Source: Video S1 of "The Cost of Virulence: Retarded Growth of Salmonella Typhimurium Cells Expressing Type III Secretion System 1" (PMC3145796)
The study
The authors use single-cell fluorescent reporters, time-lapse microscopy, competition cultures and mathematical modelling to study expression of the type III secretion system 1 (ttss-1), a virulence system, and growth in Salmonella enterica serovar Typhimurium outside a host.

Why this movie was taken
It belongs to the time-lapse experiments on agar pads soaked with filter-sterilised spent LB medium, taken from a culture at OD600 0.9, under ambient air at 37°C. The bacteria (probably strain M556) carry the plasmid psicA-gfp, in which the sicA promoter of ttss-1 drives GFP; green signal in a cell therefore reports ttss-1 expression. A single panel follows one micro-colony, apparently as phase contrast (cells dark) overlaid with GFP in green; the green tint of the background differs between the first and last frames, so it should not be read as reporter signal. 36 frames; frame interval, total duration and scale are not given for this file, and no clock or scale bar is printed.

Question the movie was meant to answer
How do reporter signal and growth of individual cells in a micro-colony behave over time on spent medium?

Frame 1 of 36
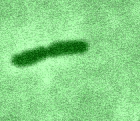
The micro-colony starts from a single *Salmonella* Typhimurium dividing, or just divided, into two sister rods, so its founder was recently in the growth cycle. The rods lie end to end, similar in length, with a narrowed, slightly kinked junction where the division septum would be. At this resolution I cannot tell whether their cytoplasms are already separate.

The system under study is ttss-1, a needle-like secretion machine that injects effector proteins into host cells and drives invasion. From other work, HilD and related regulators feed forward on one another to activate HilA and then InvF, which with the chaperone SicA switches on the sicA promoter (PMC10761746). This circuit typically turns on in only some genetically identical cells, in late exponential and early stationary growth (PMC8192010). Spent medium offers depleted nutrients and accumulated products, probably resembling those conditions. Building the apparatus and its effectors may also cost growth, so following reporter and division in the same lineage can test whether expressing cells grow more slowly. GFP is usually stable, so its level reflects past synthesis and dilution by growth as well as current promoter activity.

Both sisters exceed the surroundings in reporter signal only slightly, by about a tenth, and equally. They are probably ttss-1-off or at a basal level, since an excess this small could come from the overlay itself.

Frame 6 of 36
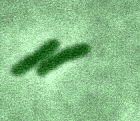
The two sisters have completed separation and are growing, so this spent medium still supports biosynthesis. Their shared junction first hinges into a V, then the new poles made at division slip past each other until the rods lie partly side by side. This settles the earlier doubt: they are now two independent cells. The outer, older poles stay roughly the same distance apart, so the added length goes mostly into overlap. Probably each cell inserts wall along its cylinder while adhesion and agar friction resist outward pushing, making the end-to-end chain buckle. The gentle bend in one sister fits such mechanical load.

Each rod lengthens by about 40–50%, at similar rates, with no clear new septum, so neither has yet completed another division.

Neither sister shows distinct sicA-reporter GFP; the overlay's tint shift is not promoter activity. With no visible difference in ttss-1 expression, their matched elongation serves as a baseline but does not yet test a growth cost.

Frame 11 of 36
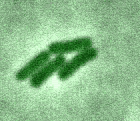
Both sister lineages have now completed another division on spent medium, giving four *Salmonella*. The two mothers constrict near midcell one after the other, only about one frame apart, and the lower one finishes second. Such close timing fits sisters that inherited similar size and growth rate. At each septum, FtsZ-guided wall synthesis probably builds the two new poles.

The daughters resume elongating without a visible pause, and combined cell length is up by roughly half since the last note. Nutrients are therefore not yet limiting enough to stop growth.

Each new pair hinges or slips at its fresh poles, as the first pair did. The lower pair slides far enough to become offset, while the upper daughter tilts, opening small gaps between the cells. Growth pressure in a colony held by agar and cell-cell contact probably drives this repacking.

The sicA reporter matches across all cells until just after the divisions, then the upper sister's two daughters edge ahead of the lower sister's by roughly a sixth. The lead is small, but both daughters share it, so ttss-1 output may be starting to differ between the two lineages. Since all four grow at similar rates, uneven dilution cannot have produced it.

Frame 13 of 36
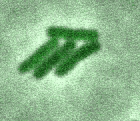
All four *Salmonella* keep elongating in this second generation on spent medium, each gaining roughly a fifth in length with no clear new septum. Their similar rates suggest that nutrients still support wall and protein synthesis in every cell, and that no lineage has slowed.

The added length is reshaping the colony. Three rods stay nearly parallel, while the fourth swings about 10–15° to lie across their ends. The pole of its sister moves from beside its end to beneath it. The elongating neighbours probably push this end outward while contact restrains the other, turning growth into torque. The gaps left between the rod tips suggest that adhesion and agar friction keep the cells from sliding into perfect alignment.

The rotated cell and its sister now carry about 40% more sicA-reporter signal than the other pair, up from roughly a sixth in the last note. The gap remains when the phase-contrast shading of the cells is set aside, so it probably reflects ttss-1 expression shared by a lineage that traces back to one of the first two sisters. Both lineages elongate alike over this interval, so the brighter pair must be making more GFP rather than diluting it less.

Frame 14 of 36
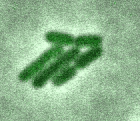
Two of the four *Salmonella* now divide within the same single-frame interval, so the colony is completing its third round of division and spent medium still supports septation. The crosswise cell pinches near its middle into two short rods that bend at the junction. The outer rod of the parallel set also constricts near midcell, opening a small gap against its neighbour. Both cuts produce roughly equal halves, as expected when the Min system and nucleoid occlusion confine FtsZ to midcell, although cytoplasmic separation cannot be confirmed.

The other two rods lengthen by about a tenth but show no clear septum. One cell from each sister pair has therefore divided ahead of its sibling, probably reflecting ordinary variation in birth size or septation timing.

The crosswise cell's daughters and its sister now carry nearly twice the sicA-reporter signal of the other lineage, in which the outer pair and the middle rod are still equally low. This supports ttss-1 coming on in one of the two founding lineages. Each lineage has a divider and both lengthen at similar rates, so expression carries no visible growth cost yet.

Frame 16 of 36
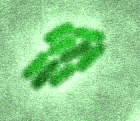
The two undivided *Salmonella* now split, first the crosswise cell's sister and one frame later the middle rod, giving eight cells. The third round of division is therefore complete within about two frames across the colony, and spent medium still supports growth. The first new pair kinks apart, and its inner daughter slides alongside one crosswise daughter, which swings about 40° into near-parallel alignment, probably pushed by elongating neighbours.

The sicA reporter now comes on in a second lineage. The outer pair, no brighter than the middle rod at the last note, reaches nearly twice the signal of the middle rod's daughters, while the crosswise lineage remains brightest. Outer and middle rods are sisters, so one branch has raised ttss-1 expression beside a branch that stays low. Within each pair of daughters the levels are similar, as expected when they share GFP and probably regulators. The background brightens in the same frame, so display scaling inflates the absolute jump, but it cannot change the ratio between cells in one frame.

The dim mother divides last and at the greatest length. Its lineage gains about 22% over these two frames, against roughly 13–15% in the brighter lineages. This is a small, early hint that growth is parting along reporter state.

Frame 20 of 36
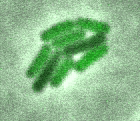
The eight *Salmonella* elongate without a visible new division, and the two dim sisters pull clearly ahead. Each gains roughly a quarter to a third in length, while most reporter-positive cells gain about a tenth to a fifth and the outer pair least. The positive cells gain nearly all of this early and almost stop by the end of the interval, when the dim sisters slow too. This strengthens the hint of a growth cost. In other work, cells expressing the HilD regulon grow about half as fast, and this defect is probably tied to making effectors and is separable from damage to the envelope (PMC9017878). With only two dim cells here, the inference stays tentative.

The background tint fades, yet six cells keep clear sicA-reporter GFP beside the two dim ones, so the difference is real heterogeneity. The outer pair has caught up with the crosswise lineage and now carries more than three times the signal of the dim sisters, its closest kin. Their unequal growth could account for only about a 1.3-fold difference through dilution, so the outer branch must have made far more GFP.

The dim sisters' elongation probably helps splay the colony: they bend further apart, and one pushes its outer pole up to a crosswise daughter.

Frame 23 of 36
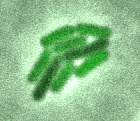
The colony is growing slowly whatever its reporter state, probably because spent medium on the pad is becoming less able to support growth; eight *Salmonella* alone seem too few to exhaust it. No cell divides. The two dim sisters together gain about 6% in length, mostly by the lower one pushing its outer pole further past its neighbours, and the sicA-reporter-positive cells change by a few percent at most, close to what blurred poles allow me to measure. The dim cells elongate by about 2% per frame, down from about 10% when they were born.

The shared slowdown does not erase the difference between states: positive cells have almost stopped, while dim cells still lengthen slightly. The dim cells are now roughly a third to a half longer than most positive ones, despite being born last, partly because their mother divided at a greater length. That keeps a growth cost of ttss-1 plausible, but this interval adds little, since all growth is faint and only one dim lineage exists.

Reporter state holds: no dim cell gains clear GFP and no positive cell loses it. With so little growth, stable GFP would hardly be diluted, so persistent signal does not prove that the sicA promoter is still active.

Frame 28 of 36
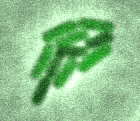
Growth is now sharply split along reporter state: the dim *Salmonella* pick up speed and one divides, while the six sicA-reporter-positive cells stay almost arrested. The upper dim rod thins near midcell, then separates into two roughly equal daughters, making nine cells. The inner daughter swings out of line, probably pushed as its kin elongate, and opens a gap beside a positive neighbour. The lower dim sister lengthens by about a fifth to a quarter and bends near its middle; a septum there is possible but not clear. Together the dim cells gain about 17%, while the positive cells change by a few percent at most and none divides.

Nutrient exhaustion cannot explain the arrest of positive cells, because dim cells grow between them on the same medium. A growth cost of ttss-1 is better supported: two separately activated lineages have both stalled, and the one branch that stayed low has not. However, all dim cells share one lineage, and a stress signal that both raises ttss-1 and slows growth would look the same. The new daughters remain dim, so the low-expression state passes through another division.

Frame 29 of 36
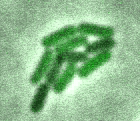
The dim lineage completes another division, while the sicA-reporter-positive *Salmonella* still do not divide. The lower dim sister, whose midcell bend left septation uncertain in the last note, now narrows sharply there and breaks into two roughly equal, offset rods. The two halves keep nearly the same direction, and the outer daughter's old pole moves slightly further out, probably because new poles slip sideways once the septum no longer holds the halves in line. Cytoplasmic separation itself cannot be seen.

Both dim sisters have therefore divided close together, taking their lineage from two of eight cells to four of ten, as a growth cost of ttss-1 expression would predict. Because these sisters share an origin, this is partly repeated evidence from one lineage. A heritable fast-growing state arising for another reason would look similar.

All four dim cells stay low. The inner daughter looks paler than its sister, but without distinct GFP; tilt or glow from adjoining positive cells could explain that. The six positive cells show no clear elongation, and their common dimming over this one frame matches a drop in the background, so it is within overlay variation.

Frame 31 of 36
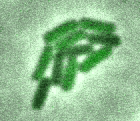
The dim lineage keeps growing after its round of division, and its expansion now rearranges the colony. Its four *Salmonella* each lengthen by roughly a tenth, close to what blurred poles let me measure, and show no clear new septum. The six sicA-reporter-positive cells change little in length but are displaced. The upper outer dim cell swings toward the top positive rod and extends its old pole further beyond its neighbours. Later, the lower dim pair slips from end to end into partial overlap. Its inner cell turns more upright together with the adjoining positive rod, opening a gap beside the flank positive cell. Elongation against adhesion and contact probably builds up strain that freshly separated poles release by slipping, as in earlier rounds.

Both inner dim cells are paler than their outer sisters, and the upper outer cell is paler at its inward end. This pattern follows proximity to positive neighbours, so it favours optical glow over new ttss-1 expression. Reporter states otherwise hold.

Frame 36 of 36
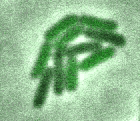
The dim lineage ends the movie still growing on spent medium, while the sicA-reporter-positive *Salmonella* remain nearly arrested. The four dim cells together lengthen by about a quarter, without a clear septum, against a few percent at most in the six positive cells, close to measurement error. No positive cell has divided since the colony reached eight, whereas both dim sisters have, leaving four dim cells among ten.

Dim-cell growth keeps deforming the colony. The lower outer cell slides its inner pole further up between its dim sister and a flank positive cell. The upper inner cell bows, probably because its ends are confined, and the gap beneath the upper positive cells widens.

Reporter states hold: positive cells still carry about three times or more the signal of dim ones. Yet the positive cells' signal falls over this interval by roughly 15%, and by about 30% since the middle of the slow-growth phase at a similar background level. They hardly grow, so dilution cannot explain this; bleaching, display scaling or falling promoter activity with GFP turnover could. The persistent split fits a growth cost of ttss-1 expression, although another inherited difference remains possible with one dim lineage.

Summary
Ttss-1 is controlled by a positive-feedback circuit that, in other work, switches on in only part of a clonal population (PMC8192010). Building the apparatus and its effectors may divert resources from growth. Here two newly formed *Salmonella* sisters, with equal and very low sicA-reporter signal, grow at similar rates on spent medium (frames 1–6), become four by frame 11 and eight by frame 16. Elongating cells push and slip past one another throughout, probably because adhesion and agar friction resist expansion.

The upper sister's lineage edges ahead in reporter signal by frame 11 and is clearly brighter by frames 13–14. The outer pair of the other lineage follows at frames 15–20, leaving six reporter-positive cells and two dim sisters. The dim lineage already elongates faster over frames 14–16. Positive cells almost stop by about frame 19, when dim cells also slow. Dim cells then speed up and divide at frames 28 and 29, while positive cells never divide again. The movie ends with ten cells, four dim and six positive, and the dim cells still growing. The frame interval is unknown, so no real rates can be given.

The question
The movie answers partly. Descendants of one founder diverge into reporter-positive and dim cells (frames 11–20), and the states persist to frame 36, although positive signal fades somewhat late. Reporter levels part first, while all lineages still grow alike (frames 11–14); growth parts afterwards. From frame 20 to 36 the positive cells barely lengthen, whereas the dim lineage gains nearly 80% in total length. Because the two types touch on the same pad, medium exhaustion alone cannot explain the arrest. Uneven dilution cannot create the split either: between frames 14 and 20 the outer pair rises from equality to over three times its dim sister branch, when unequal growth allows only about 1.3-fold.

This supports slower growth in ttss-1-expressing cells, in line with microfluidic work in spent LB, where expressing cells grew at 0.26 and non-expressing cells at 0.96 doublings per hour (PMC4138020). It does not prove that expression causes the slowing. Two lineages turned on and stalled, but only one stayed dim, and overlay scaling varies, so promoter onset cannot be timed precisely.

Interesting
1. The middle and outer rods are sisters, born around frames 8–9, and stay equally low until frame 14, yet their branches take opposite states by frame 20. The difference therefore shows about a generation after they separate, and GFP maturation means the switch was probably somewhat earlier. Unequal regulator partitioning or later chance activation could explain it. Confidence is fairly high for the pattern, low for the cause. Test: track many lineages with a fast-maturing, unstable reporter and measure HilD in sisters.

2. Positive cells divided on schedule until frames 14–15 and stopped elongating only after their signal was clear. Expression may impose a delayed cost, or a shared stress signal such as ppGpp may raise ttss-1 and slow growth. Order is moderately secure, mechanism speculative. In other work, removing most apparatus genes did not restore growth, and removing effectors did so partly (PMC9017878). Test: induce HilD in spent medium with and without effector genes, and alter ppGpp separately.

3. Dim cells slowed from about 10% elongation per frame to about 2% around frames 20–23, then recovered to 4–5%. They may switch nutrients, or use what arrested neighbours leave. Confidence is moderate for the slowdown, if the frame interval is constant, and low for the cause. Test: measure growth in microfluidic channels with constantly refreshed spent medium, with and without positive neighbours.

